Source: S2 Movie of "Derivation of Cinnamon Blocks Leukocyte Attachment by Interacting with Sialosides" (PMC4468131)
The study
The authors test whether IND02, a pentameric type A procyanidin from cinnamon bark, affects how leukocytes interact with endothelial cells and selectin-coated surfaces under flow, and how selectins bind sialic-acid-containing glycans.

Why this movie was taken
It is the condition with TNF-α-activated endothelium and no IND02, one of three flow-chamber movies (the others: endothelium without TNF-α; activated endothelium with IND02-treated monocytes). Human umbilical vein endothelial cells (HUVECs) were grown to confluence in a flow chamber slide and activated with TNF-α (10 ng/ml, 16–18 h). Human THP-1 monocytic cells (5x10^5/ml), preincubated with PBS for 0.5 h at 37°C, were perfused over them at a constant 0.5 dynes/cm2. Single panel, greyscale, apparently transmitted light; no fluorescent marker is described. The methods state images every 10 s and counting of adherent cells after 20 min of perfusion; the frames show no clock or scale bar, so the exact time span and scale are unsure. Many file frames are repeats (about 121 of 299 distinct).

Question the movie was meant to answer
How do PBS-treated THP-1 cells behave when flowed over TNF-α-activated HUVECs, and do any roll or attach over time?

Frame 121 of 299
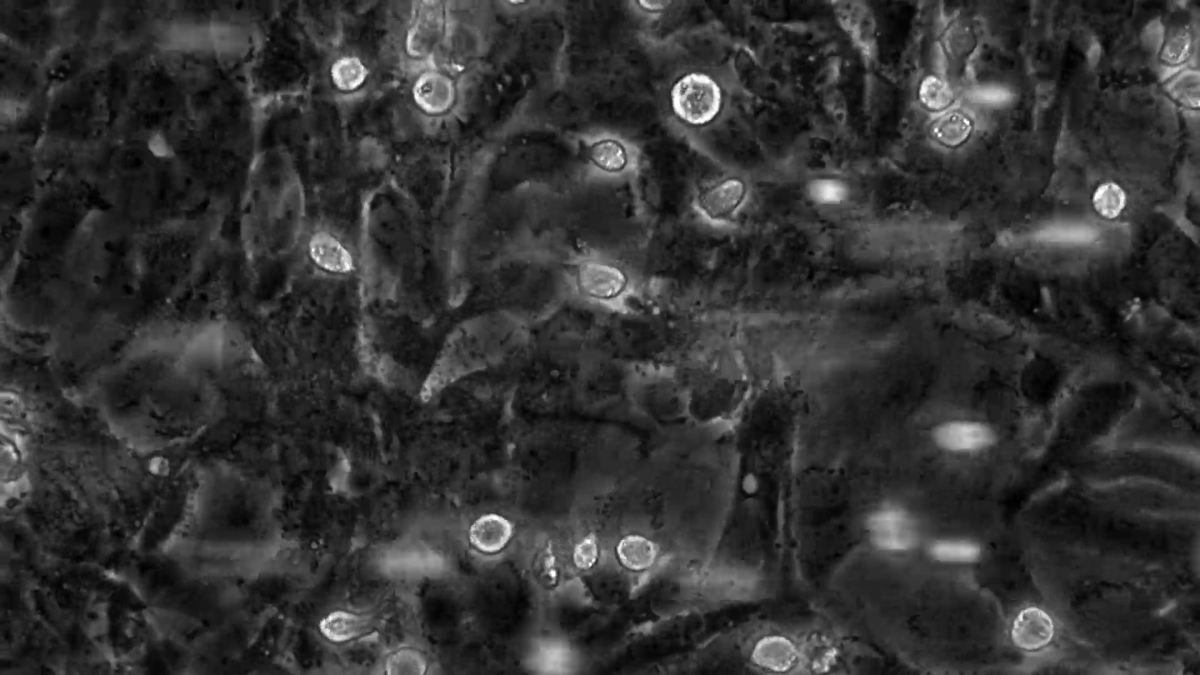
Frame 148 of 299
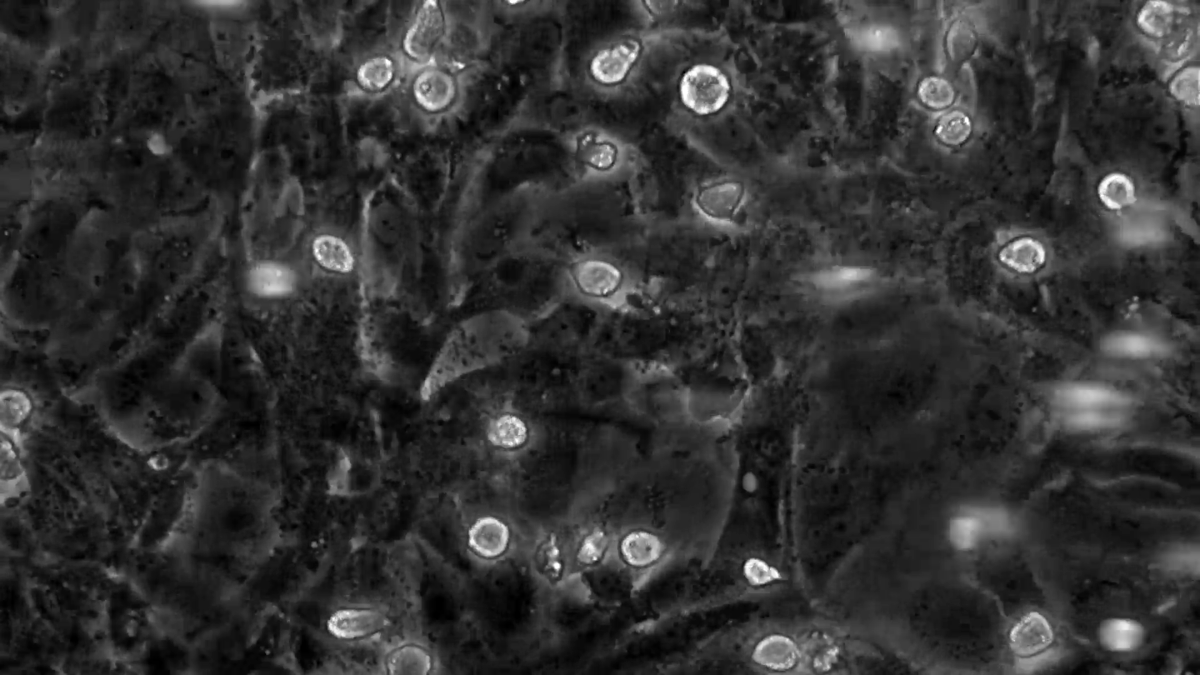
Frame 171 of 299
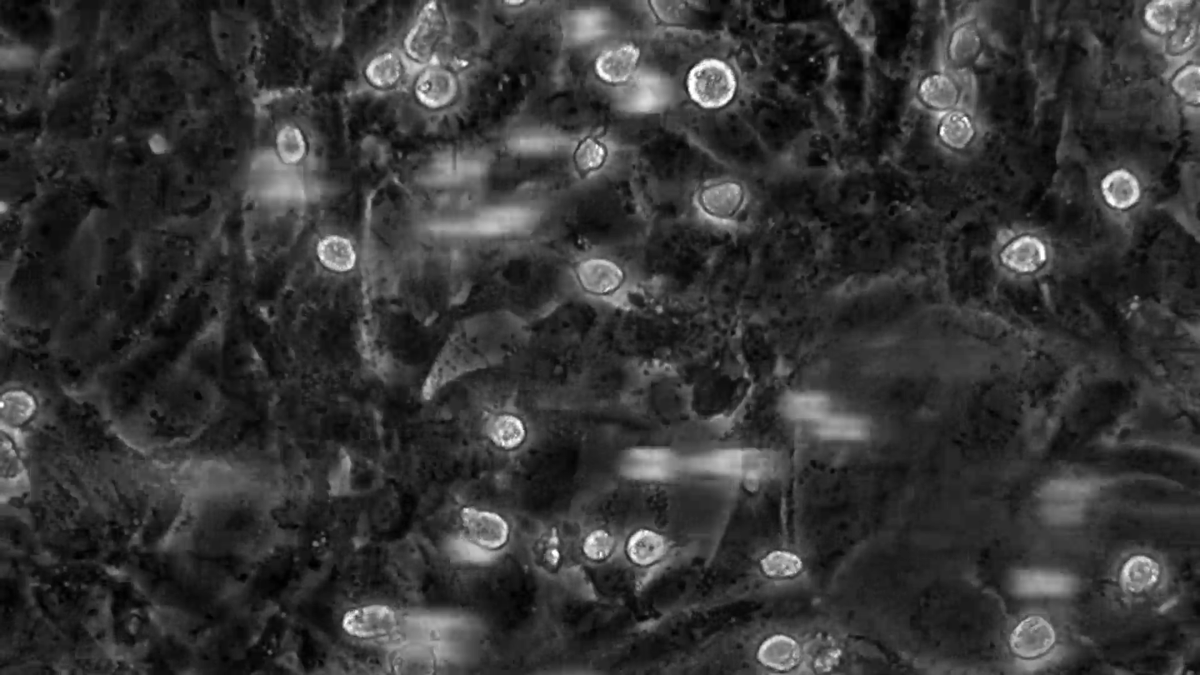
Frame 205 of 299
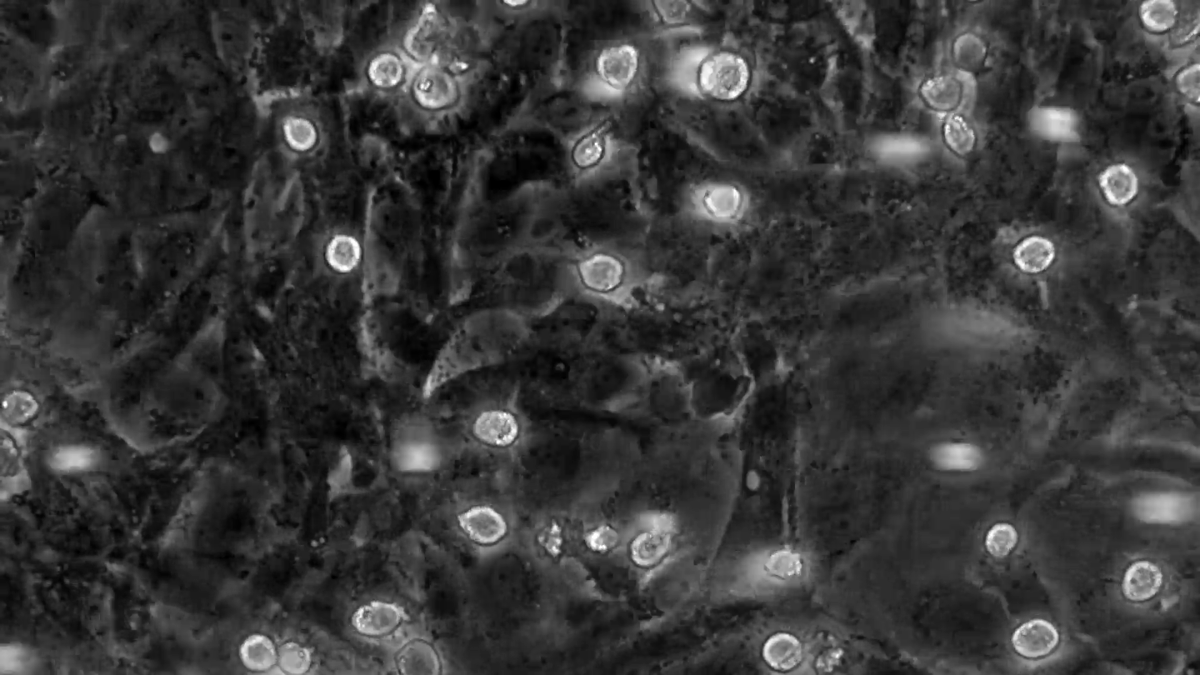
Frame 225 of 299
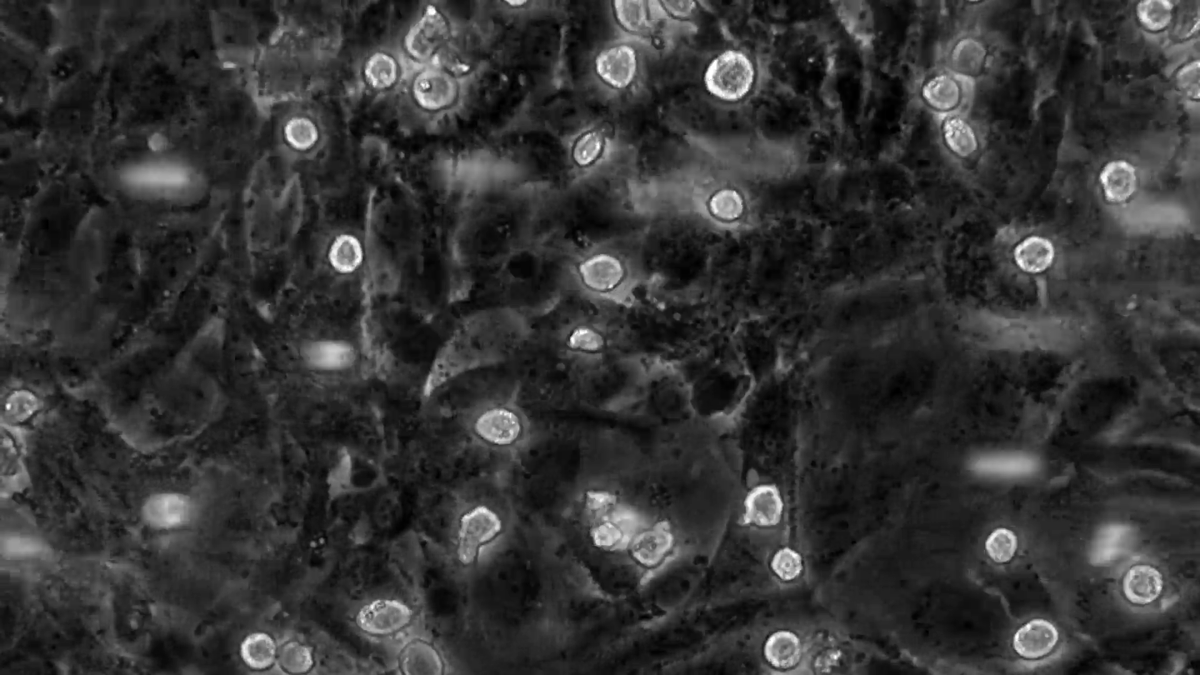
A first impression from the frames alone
Newcomers often stop on the apparent upstream side of a bound monocyte. Seen: if the shared hop direction is downstream, several newcomers settle just upstream of an already held cell: beside the upper cluster (119), beside the large round cell (136), at the lower edge (203-205), at the upper edge (263), and twice in succession below the crescent HUVEC (about 254 and 288-297), so that this row grows upstream. The frame 297 pair also stops upstream of a held cell, though downstream of another pair. Knowledge: leukocyte-mediated secondary capture is usually described as placing cells downstream of the bound cell, in its wake. Inference: bound cells may act as bumpers that stop slow cells near the wall by collision. Selectin-independent trapping like this could persist under selectin blockade and so affect adherent counts in the IND02 comparison. Chance and shared adhesive patches remain possible.

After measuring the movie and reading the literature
Do bound monocytes stop newcomers upstream?
Newly arriving monocytes settled upstream of an already attached cell more often than downstream of it in two movies, by hand count, but usually without touching it, so the idea that attached cells act as bumpers is not shown.

Do monocytes already held on inflamed endothelium stop the next ones, and on which side? The first reader saw newcomers settle upstream of held cells and proposed that held cells act as bumpers.

The tests that would settle cause, inert beads of cell size and repeat fields, cannot be run. The strongest result against the observation comes next: without the reader's seven named events, the remaining close arrests are 11 upstream and 5 downstream, compatible with chance, and only 3:2 in the same flow lane. Fully automatic tracks give 18:9, also compatible with chance.

Direction is sound. Bound cells creep rightwards, 19 against 2 of 28, and visible hops go right, so left is upstream. This is inferred from bound cells, since free cells cannot be followed.

By hand list, 18 of 23 newcomers with a held cell within 110 px stopped upstream. Correction for range gives p=0.005. If the same arrest sites are kept and only arrival order is shuffled, the bias is rarely reached (P=0.006), so fixed sticky patches alone are a poor explanation of the hand list. Downstream creep of older cells is also a poor one. The list was not blind.

The IND02 movie did not prompt the idea. It leans the same way at close range, 8:2, fading to 12:8. Its clearest signal is in the same lane: 9:2 by hand and 11:3 automatically (p=0.065 and 0.057), with the opposite lean off lane. The lane split was chosen after looking. The movie without TNF has too few arrests to test.

The mechanism stays open. Two S2 newcomers hop and stop against a neighbour, and an S3 row grows upstream, so bumping happens. But most named S2 cases stop with a gap: five of seven are 62-103 px from the held cell, when a cell is about 35-40 px wide. Near-contact arrests in S2 are no commoner than random placement gives. Whether the S2 bias is confined to the lane depends on whether older cells are placed where they now sit or where they first stopped.

The passages read and Figs 1 and 2 report attached counts and stills, not placement. The nearest paper opened states the opposite, downstream capture, for tumour cells on neutrophils. What remains is a suggestive asymmetry in two fields, of unproven cause.

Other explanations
(1) Contact bumper (0.2). For: hop-to-contact events; S3 same-lane 9:2 and automatic 11:3; 8 of 20 close S3 arrests are within about 1.5 cell widths, 6 up 2 down; lane-specific split in S2 if earlier cells are put at first-seen positions (11:2 of 15:5). Against: S2 gaps, S2 off-lane bias at current positions, S2 automatic 7:5.
(2) Fixed adhesive patches alone. Should give a symmetric order; the shuffle test speaks against them for the hand list. Patches that change with time are untested.
(3) Downstream creep of older cells from a shared site (0.05). Bias survives at first-seen positions; creep in the unseen 10 s remains possible.
(4) Fewer arrests in the downstream wake (0.1). S2 downstream 5 vs 8.9 by random placement; S3 8 vs about 5 within 94 px goes against it.
(5) Long-range slowing of flow (0.05). Not measurable here.
(6) Flow the other way: unlikely, by creep and hops.
(7) Selection by a non-blind list: supported by the weaker automatic result and 11:5 without named events.

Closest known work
PMC3281875 (opened in passages), nearest: tumour cells meeting adherent neutrophils under flow; says they tend to be captured on the downstream side, not upstream or lateral, and that collision and reduced shear aid arrest. Same: arrest beside a bound leukocyte under flow. Differs: opposite side, other cell pair, contact. What would be new is only the upstream preference for monocytes, and it is fragile.
PMC8113856 (opened): review of secondary capture of neutrophils through L-selectin and PSGL-1; no placement by side in passages read.
PMC8230032 (opened): tether review, cites Kunkel 1998 on secondary capture, not opened.
PMC6527389 (abstract only): T cells crawl upstream after arrest; differs from position at arrest.
No count like this found in the searches.

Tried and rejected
Low-threshold tracking followed endothelial texture; dropped. A check and part of a check failed on code errors and were redone. Automatic hop finder found 1 hop, missing visible ones; not used. Earlier reading that the S2 bias is lane-independent is withdrawn as a firm argument: it holds at current positions (9:2 vs 9:3) but not at first-seen ones (11:2 vs 4:3). Earlier emphasis on IND02 clustering is withdrawn after the shuffle test. Bursts of passing cells in S3 show uneven flow; not pursued.

